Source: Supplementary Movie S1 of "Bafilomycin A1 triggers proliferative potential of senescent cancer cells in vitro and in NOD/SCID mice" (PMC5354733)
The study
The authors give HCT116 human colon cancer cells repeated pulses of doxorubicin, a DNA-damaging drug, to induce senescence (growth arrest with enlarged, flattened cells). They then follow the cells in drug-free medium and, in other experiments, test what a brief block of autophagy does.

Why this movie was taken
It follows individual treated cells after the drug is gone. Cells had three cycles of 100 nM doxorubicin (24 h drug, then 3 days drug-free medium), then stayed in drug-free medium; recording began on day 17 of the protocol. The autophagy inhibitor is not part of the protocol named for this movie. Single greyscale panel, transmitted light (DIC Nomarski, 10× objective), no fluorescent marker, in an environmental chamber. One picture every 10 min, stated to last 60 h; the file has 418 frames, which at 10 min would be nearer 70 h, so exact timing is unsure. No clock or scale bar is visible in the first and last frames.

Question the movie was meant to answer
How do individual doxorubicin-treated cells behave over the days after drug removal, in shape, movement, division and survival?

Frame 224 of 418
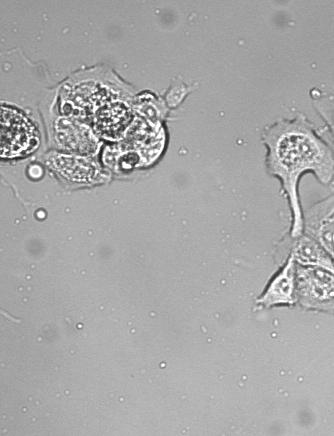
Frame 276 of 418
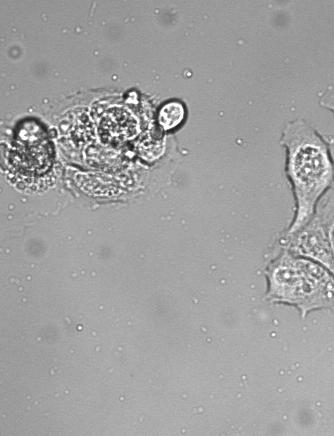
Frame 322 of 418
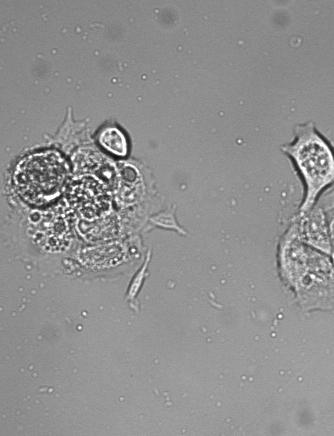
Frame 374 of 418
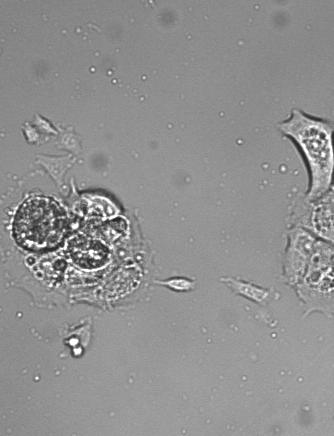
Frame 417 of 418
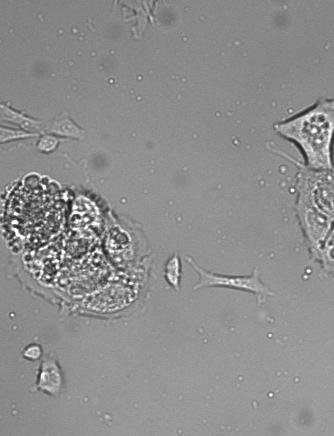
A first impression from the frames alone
Treated culture contains fully cycling cells: two small cells become four while the giants do not divide. Seen: there are two spread small cells above the cluster at 345. One is rounded at 357's neighbour group stage and the count reaches four spread cells by 369-381; the notes record rounding, a dumbbell and quick re-spreading. No giant cleaves in the whole movie. Established: this sequence is normal mitosis with cytokinesis. Inference: growth arrest is not uniform after three drug pulses, and the cells that cycle are the small ones beside the giants. The contrast within one field is the movie's clearest evidence of regrowth.

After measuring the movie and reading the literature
Small cells beside drug-treated giant cells divide
In one colon cancer culture given three pulses of doxorubicin, two of two small cells followed next to a cluster of giant cells rounded up and split into two spread, moving cells; this is the 'proliferating progeny' the paper says its movie shows, and the movie does not show where the small cells came from.

The question was whether cells that had come through three doxorubicin pulses can complete a division while the giants beside them do not visibly divide. There is no DNA, cell-cycle or senescence label, so arrest, ploidy and origin cannot be tested in this file.

The reported event is there. Two of two small spread cells followed above the cluster go through rounding, a bright sphere, a dumbbell and separation into two spread, moving cells. The right one splits between frames 350 and 351, the left one between 363 and 364. Four cells are present there to the end, one rounding again at 416-417. A contrast trace rises at both episodes, though it is noisy elsewhere. Mitotic spheres have a ring radius of 8 px, against 26-29 px for the rounded giant. Nothing divides at 357, as the first reader wrote.

Three more small cells split, at 245-246, 371-372 and 403-404. Only the two reported divisions, 2 of 5, end in two clearly separate spread daughters; one is lost at the cluster edge and two end ambiguously. Small cells also round and re-spread without splitting. No clear giant cleavage was seen in the frames sampled, but the crowded cluster makes that a weak negative.

The interpretation is partly supported. Division is seen in small cells in a field where giants are not seen to divide. 'Fully cycling' is not shown, because no cell was tracked from one mitosis to the next. If the two dividing cells were daughters of the 246 split, their cycles would be 17.5 and 19.7 h, but the tracks are lost. Nor does the movie show whether small cells escaped arrest or came from giants. One small cell near frame 140 and one visible split do not account for six outside at 345, so more small cells or hidden divisions are needed (inference).

The paper already reports this. Its text and movie title say senescent cells produce viable, migrating, proliferating progeny, and Fig. 2B puts arrows on these small cells, including the two that divide next. Fig. 5D shows Ki67 in small progeny and some polyploid cells. A later paper states that time-lapse cannot tell a small cell beneath a giant from one inside it, which is the limit here. What I add is frame times, a count, and two ambiguous endings that overlap could explain and that my area measurement could not settle. The finding is real, ordinary and reported.

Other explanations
1. Giants release the small cells, which then divide (the authors' view of origin). Compatible with the frames; small cells emerge from the cluster edge, but 0 releases from a giant's cytoplasm are resolved. About 35% for at least some.
2. Small survivors or escapers hidden under or over the giants divide and crawl out. Equally compatible, 0 tests separate it from rival 1. About 60%.
3. Anucleate fragmentation or apoptosis. Against: both products of both events spread, move and last for hours. No DNA label. Under 3%.
4. Immigration as the source of the extra cells. Against: both splits are followed frame by frame. Under 2%; the earlier ancestry stays open.
5. Rounding mistaken for division. Real at 302, 312, 327 and 331; excluded for the two reported events by dumbbell and two separate products.
6. File artefact or splice. Against: no duplicated neighbouring frames, continuous tracks.

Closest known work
Nearest: PMC5354733, the source (opened in passages): same movie, same claim of proliferating small progeny. Left as new: only the frame times and counts of individual splits, and the note that origin is not resolved.
PMC9368617 (opened in passages): MCF-7, MDA-MB-231 and HCT116 cells after drugs; polyploid senescent cells giving 'mitotically dividing progeny'. It warns that time-lapse cannot tell a small cell under, above or inside a giant, so that caveat is also already in print.
PMC7504443 (opened in passages): doxorubicin-treated breast cancer cells; escapers resume division, and live imaging is offered as support that they come from giants. Different cell lines.
PMC4381604 (not opened, search): irinotecan; subpopulations resume proliferation.
PMC6199859 (not opened, search): A549 giants resume dividing after staurosporine removal.

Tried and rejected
- Automatic bright-blob mitosis detector: swamped by granular giants, not used; the five splits were found by eye, so the count may be incomplete.
- Automatic area segmentation: failed on flat low-contrast cells, not used.
- Complete lineage tree: not possible; daughters of the 246 split are lost at the cluster edge.
- Rounding as sufficient evidence of mitosis: rejected (302, 312, 327, 331).
- Immigration and splice: rejected for the two splits.
- A search for single-cell doxorubicin lineage tracking returned nothing closer.

